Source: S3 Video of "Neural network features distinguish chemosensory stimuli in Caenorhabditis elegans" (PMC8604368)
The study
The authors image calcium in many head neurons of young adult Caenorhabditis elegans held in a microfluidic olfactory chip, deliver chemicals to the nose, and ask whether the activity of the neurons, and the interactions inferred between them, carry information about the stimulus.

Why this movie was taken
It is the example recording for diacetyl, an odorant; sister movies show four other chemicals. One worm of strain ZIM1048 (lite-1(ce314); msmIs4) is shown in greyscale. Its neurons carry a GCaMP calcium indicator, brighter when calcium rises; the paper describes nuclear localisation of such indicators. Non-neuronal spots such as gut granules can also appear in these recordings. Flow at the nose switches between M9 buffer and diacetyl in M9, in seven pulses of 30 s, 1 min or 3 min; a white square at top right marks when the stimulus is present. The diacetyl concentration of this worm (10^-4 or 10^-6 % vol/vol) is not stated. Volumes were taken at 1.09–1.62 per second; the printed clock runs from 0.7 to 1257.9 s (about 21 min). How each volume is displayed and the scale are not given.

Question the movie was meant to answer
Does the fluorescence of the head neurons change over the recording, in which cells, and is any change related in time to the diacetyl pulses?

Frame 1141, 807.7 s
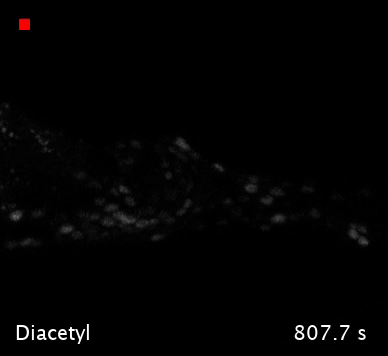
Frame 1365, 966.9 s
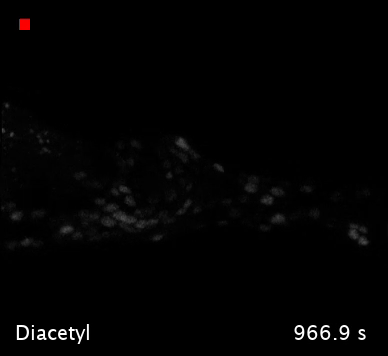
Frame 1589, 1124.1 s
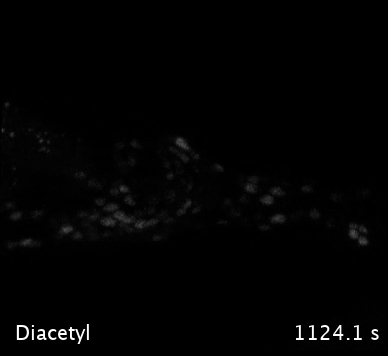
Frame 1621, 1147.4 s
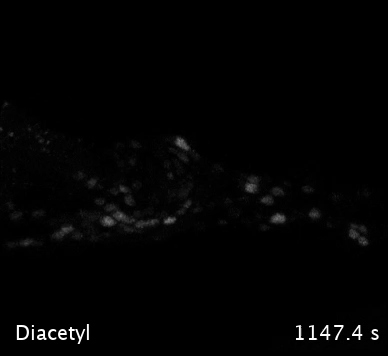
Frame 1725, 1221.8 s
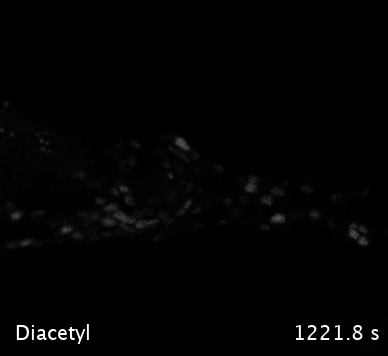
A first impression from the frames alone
After the fifth odour removal, part of the front-silent state drops out and is not seen again, suggesting a third network state. Seen: the nucleus behind the group is bright whenever sampled in established front-silent bouts from 72.9 s to 718.5 s (72.9, 109, 143, 240.7, 474.3, 504, 648.4, 682.4, 718.5 s). It is near background at 754.6 s and in every later sheet frame, including 1257.9 s, when the forward opposite-edge nucleus has come back. The intermittently active ventral-edge nuclei are also missing from the late sheet frames in the same positions. The notes treat 648-1130 s as one bout of one state, but its membership changes at about 720 s. Inference: the front-silent state may have at least two sub-states, and an odour-off input may have moved the network into a quieter one for minutes. Known from other work: immobilised worms can enter long, low-activity, quiescence-like states. Gradual fatigue, bleaching or cell health are alternatives, but neighbouring nuclei stay visible and the drop takes seconds.

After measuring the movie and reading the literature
Two nerve cells fall silent after odour removal
In one worm, a pair of nerve cells switched off about four seconds after the fifth odour removal and stayed off for the last nine minutes, leaving a quiet brain pattern that the worm had already shown before the first odour pulse.

What cannot be settled comes first: this is one worm, its cells are unidentified, and there is no buffer-only movie, so cause is untested. Only 1 of 7 odour removals led into the quiet state, and only 1 of its 3 long bouts began at a removal.

Worms held still keep running through brain patterns thought to match going forward and reversing. The lead asks whether one pattern lost members after the fifth removal.

The core sighting is real. A nucleus behind the ventral group and a twin deeper in the head follow each other almost perfectly (r = 0.99). At the fifth removal (720.7 s) both collapse within about 4 s, from 60 to 17 and 21 to 6 grey levels, and 2 of 2 stay off for the remaining nine minutes. The picture does not move, 5 of 5 control nuclei do not fall likewise, and the silent twins still flicker together (r about 0.47, median 0.02), so they are present and alive.

The reading needs correcting. The quiet pattern is present at about 14-69 s, before the first odour, again at 725-1130 s, and from 1215 s on. The pre-odour pattern correlates 0.80 with the late one, against 0.35-0.48 for four other forward-like bouts. It leaves 4-8 of 44 nuclei active. One small ventral nucleus said to be lost partly returns. A third state is therefore modestly supported; one first entered after the fifth removal is not.

Three removals came while the pair was on, and in 3 of 3 it fell below threshold within 9 s; once it recovered, once the reversal-like state followed, once the quiet state. Shifting the odour times gives P = 0.003; the base rate gives about 0.01. Against this, the test was chosen after looking, a 6 s window would give 2 of 3, and 6 of 9 main drops had no removal. Two sensory-like cells still respond during the quiet bout, at 2 of 2 onsets and 2 of 2 removals, which suggests, without proving, that the change lies downstream.

The likeliest account is a known kind of quiet state, into which a switch step may have nudged the network. Microfluidic sleep with few active neurons (PMC6834590) is the nearest paper opened; what is left as new is one entry 4 s after a removal. Why the pair stayed off after the later reversal-like bout is unknown. Three of four sister movies contain quiet bouts, and 1 of 5 starts near a removal. The source text passages do not discuss this. S7C very probably plots the traces, but three requests showed only another worm's page. Identified cells and buffer-switch controls would settle it.

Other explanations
1. Loss of signal (bleaching, movement, cell death). Against: drift within 0.1 px, fall within about 4 s in 2 of 2 twins, no comparable fall in 5 of 5 control nuclei, unchanged off-level, correlated residual activity later. About 3%.
2. Spontaneous state change that coincided with the removal. For: 6 of 9 main drops had no removal; 2 of 3 quiet bouts began without one; sister movies show quiet bouts mostly away from removals. Against: 3 of 3 removals while on, shift P = 0.003 (about 0.01 by base rate), 4.2 s latency together with OFF-cell activity. About 32%.
3. Flow or pressure change at the switch rather than diacetyl. For: the paper says Buffer sessions also gave locked responses, chemical or mechanosensory. Against: nothing available here. Untested; about one fifth of the 'triggered' 65%.
4. Persistence is a separate slow process (fatigue, adaptation, hunger, light dose). For: the pair does not return after the reversal-like bout of 1130-1215 s, although it followed or accompanied the earlier front-silent returns. Against a pure run-down: the same pattern at 14-69 s. About 35% for the persistence, and compatible with a triggered onset.
5. A new third state first entered after the fifth removal (first reader): contradicted by the pre-odour bout. Below 10%.

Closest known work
NEAREST, PMC6834590 (passages opened): adult microfluidic-induced sleep, whole-brain down-regulation with a few neurons rising, one near RIS; putative sleep in under 5% of 10-min recordings of paralysed animals. Same: few-neuron quiet state in a device. Differs: behaviour measured; no odour removal trigger in the passages read. Left as new here: one entry 4 s after a removal, in one worm.
PMC7939084 (passages opened): in adult sleep, aversive sensory and first-layer interneuron responses persist, premotor ones fall. Same: ON and OFF cells still respond. Differs: single-neuron imaging, moving worms.
PMC13661047 (passages opened): ON, OFF, AVA, RME, SMDD, SMDV groups; sensory input biases AVA/RME. Same: similar groups. Differs: bacterial stimuli; no quiet sub-state in the passages read.
PMC7014571 (passages opened): RIB is forward-active; slow state cycles persist in immobilised worms. No odours in the passages read.
PMC7053779 (passages opened): PVC and RIM activate RIS, perhaps at forward-to-reverse transitions; larval.
Not opened, leads only: Nichols 2017, Skora 2018, Kato 2015, Gordus 2015 (memory, or as cited by opened papers). Nichols may already describe this state.

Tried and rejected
Drift, repeated frames and local bleaching: rejected. First clustering was contaminated by fading spots at left and hid the pre-odour match; repeated without drifting units. In-head partner first placed at (93,182), which is in the opposite state; the twin is (105,180). Odour ONSET dropping the pair: 0 of 2 onsets while on. Onset ending the quiet state: 1 of 3 (60.3 s yes, 780.1 and 901.2 s no), so not kept. Removal as general gate into quiet: 1 of 7, not kept. Stimulus square not found in sister movies; main-movie times were overlaid. S7C not displayed. Posterior nucleus (16,216), high in all three quiet bouts but declining from about 900 s and raised to 37-40 in two forward-like bouts, not adopted as RIS: no identity marker.

